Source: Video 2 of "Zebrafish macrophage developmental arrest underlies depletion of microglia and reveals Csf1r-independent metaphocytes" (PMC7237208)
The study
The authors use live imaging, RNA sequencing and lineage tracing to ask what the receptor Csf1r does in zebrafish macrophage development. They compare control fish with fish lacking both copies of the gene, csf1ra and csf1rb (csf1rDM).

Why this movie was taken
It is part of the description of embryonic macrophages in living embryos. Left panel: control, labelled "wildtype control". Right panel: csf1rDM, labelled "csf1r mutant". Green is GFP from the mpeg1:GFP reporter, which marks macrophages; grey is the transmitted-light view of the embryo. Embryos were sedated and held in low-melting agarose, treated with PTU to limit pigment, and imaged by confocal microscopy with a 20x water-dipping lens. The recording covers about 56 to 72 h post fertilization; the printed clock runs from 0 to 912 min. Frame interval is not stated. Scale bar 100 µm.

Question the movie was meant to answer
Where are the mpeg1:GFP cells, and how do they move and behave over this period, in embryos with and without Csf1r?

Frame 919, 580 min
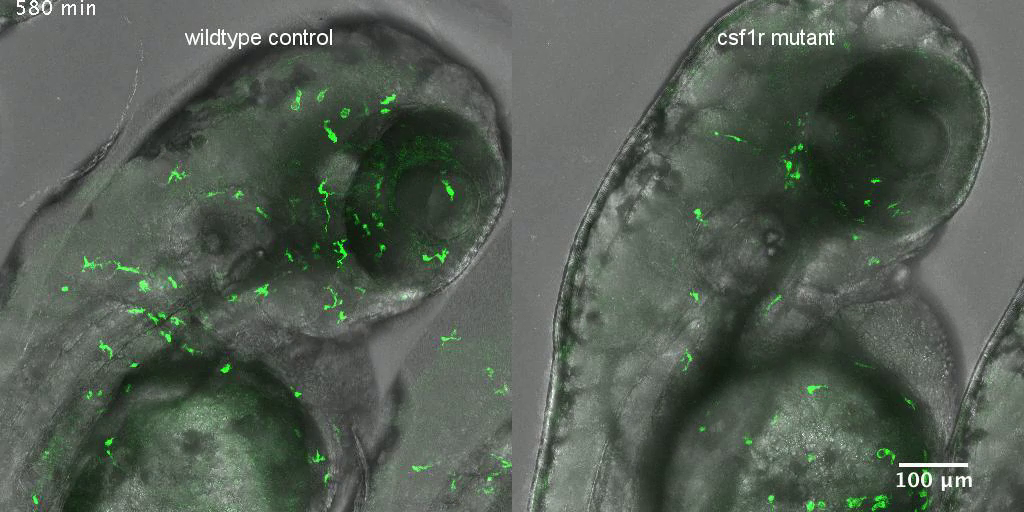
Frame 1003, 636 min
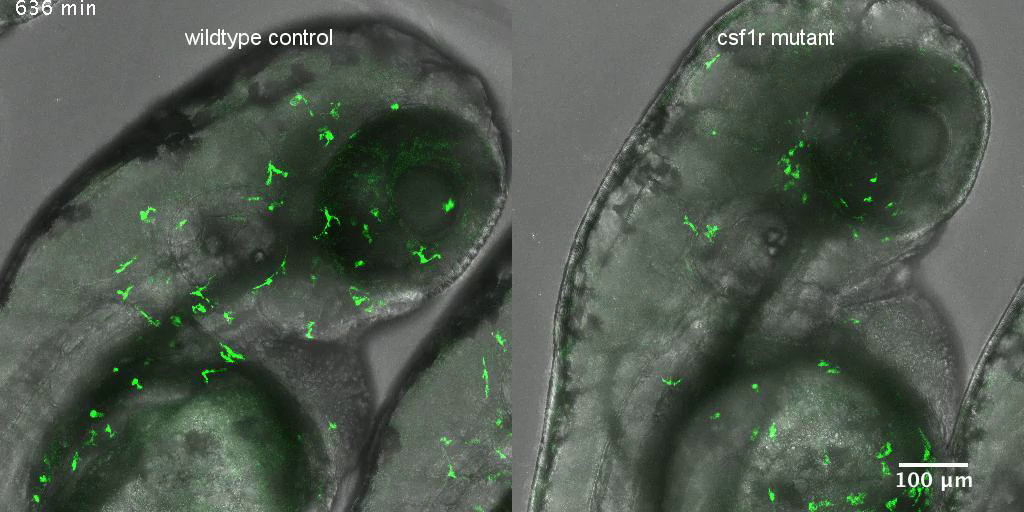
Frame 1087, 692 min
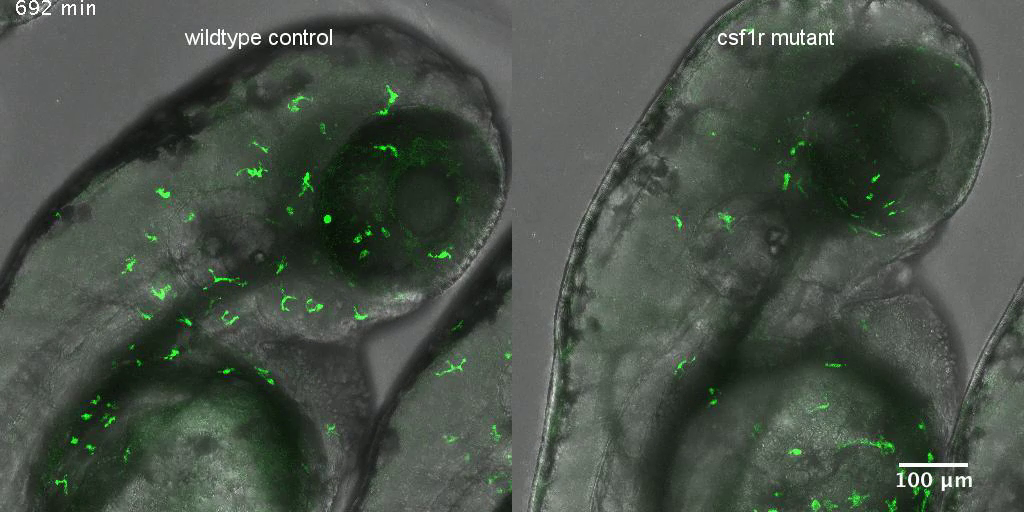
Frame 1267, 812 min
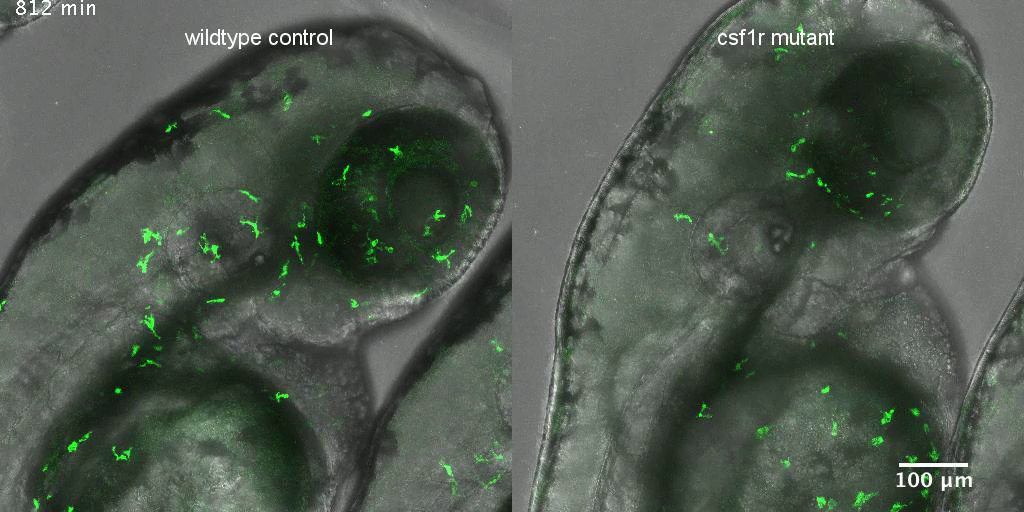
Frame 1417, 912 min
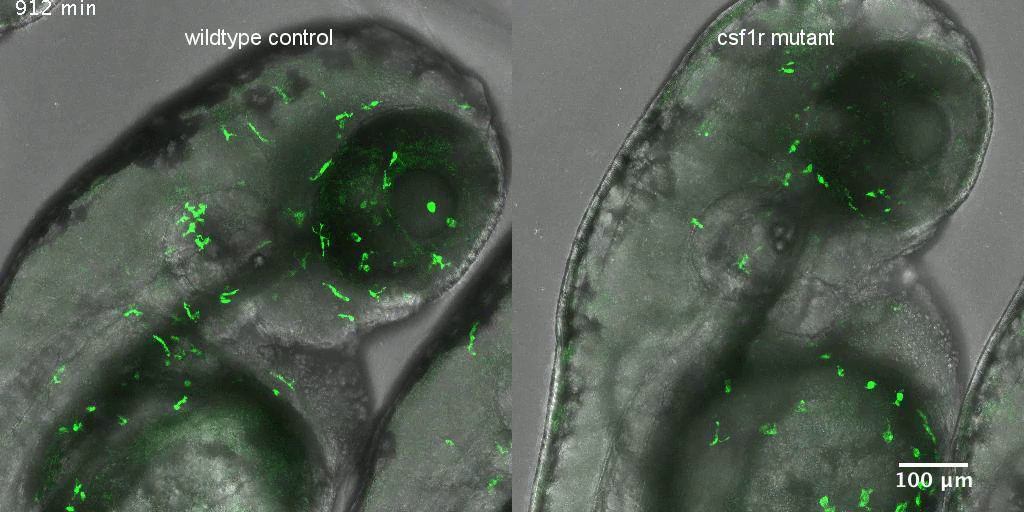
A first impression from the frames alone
Macrophages converge on the ear and form a touching cluster that outlasts earlier gatherings. Seen: a branched cell reaches the upper rim at about 752 min and a second joins it. From 844 min cells arch along the upper rear rim, and by 912 min they form a touching cluster about 65 µm long. Earlier gatherings in this fish mostly broke up within tens of minutes. Known: semicircular canal projections grow and fuse in the zebrafish ear at roughly this age. Inference: remodelling or dying otic cells may provide a local, stage-linked cue. No target is visible, and the cells could lie in the skin above the ear.

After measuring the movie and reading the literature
Macrophages gather over one fish's developing ear
In the last two and a half hours of the recording, two to four immune cells gathered over the rear half of one normal fish's developing ear and touched on and off; this was seen in one fish only, single cells had visited that ear before, and why they gathered is untested.

Tests that would decide the matter cannot be run here: there is no depth, no otic or cell-death marker, and only one fish per genotype. One test that could be run weakened the case. When every head position and every 76-min window is allowed, the ear's rise in macrophage signal ranks at the 97th percentile in the control and only the 86th in the mutant, and the control peak is centred about 67 µm behind the ear centre.

What is seen: macrophages gather late over and behind the ear of the one control fish. After removing repeated frames and registering drift, two or more objects lie over the ear in 17 of the last 20 time points, against 14 of 185 before 740 min. Head-wide signal is level, so this is redistribution. One branched cell walks in at about 740-752 min, a second after 800 min, others from behind. They touch on and off, reaching 78 µm at 904 min and 60 µm at the end.

What fails: the group does not outlast earlier ones. A dorsal cluster formed one large object in 23 of 23 time points to 88 min, against 14 of 20 for the ear cluster. The ear cells lie inside the otic outline in projection, not on its outer rim. Nor is presence at the ear new: a cell was there in 107 of 160 time points before 640 min. Only the accumulation is late. The cells trace a ring 13-22 µm from a point near the rear otolith, but I chose the centre by eye.

The mutant has no cluster: two objects in 2 of the last 20 time points. It does keep about one cell over its ear in 62 of 64 time points from 660 min, against 12 of 160 before 640 (28 of 160 with another, less stable registration). This is one cell in one fish and says nothing firm about Csf1r.

The best reading is ordinary wandering and colonization, with a chance meeting of a few cells. A cue from canal remodelling is untested; pillars have fused by 72 hpf but projections are marked from 45-50 hpf.

The source text returned no ear passage. Fig 1C shows tracks crossing the ear region without outline or time; the other figures opened do not show it. Nearest is mouse work on macrophages around the otocyst, partly Csf1r-independent. New here is only a live view in one zebrafish; five ear searches found no other.

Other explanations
(a) A stage-linked cue from canal or pillar formation or otic cell debris: about 0.15. For: wild-type pillars have all fused by 72 hpf; ring-like path. Against: no debris or uptake visible; posterior projection foci are already present at 45-50 hpf; the control ear had single visitors all along; the strongest control rise is centred behind the ear; no cluster in the mutant. Needed tests, not possible here: depth, death marker, blocked fusion. (b) Skin macrophages above the ear with no relation to it: about 0.15. For: projected view, no depth. Against: curved paths within the outline, weak. (c) Artefact or local irritation from light or agarose: about 0.05. Repeated frames removed, thresholds varied, ear drift registered; irritation not excluded.

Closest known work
Nearest: PMC6817595 (opened): mouse macrophages appear around the otocyst between E9.5 and E10.5; Csf1r-null mice lose some cochlear macrophages and keep others. Same: early macrophages at the developing ear, some without Csf1r. Differs: fixed mouse tissue. Left as new: a live view, in one zebrafish, of two to four cells accumulating over the rear ear. PMC9501668 (opened): human fetal vestibular macrophages, in connective tissue; fixed, much later. PMC9458858 (opened): zebrafish canal projections and pillars; no macrophage passage returned. PMC10273346 (opened): live otic reporter lines; no macrophage passage returned. PMC6451432 (opened): zebrafish yolk macrophage spread; ear-term matches only in references. PMC7820375 (abstract only): macrophages enter lateral line organs after injury.

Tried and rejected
'Late arrival in both fish' (my earlier wording): dropped, as the control ear had a cell in 107 of 160 early time points. 'Rise at the 98th/99th percentile' in a chosen window: replaced by the any-window scan, 97th and 86th. 'Most persistent cluster': rejected, dorsal cluster 23 of 23. 'More macrophages everywhere': rejected, head GFP level. Fixed ear disc: replaced because the ear drifts. Registration limits: chained shifts under-corrected the control, so the mutant, chained, may be off early; direct registration of the mutant gave erratic early shifts and raises its early count to 28 of 160, late count unchanged at 62 of 64. Fig 1C as replicate: not usable for timing.

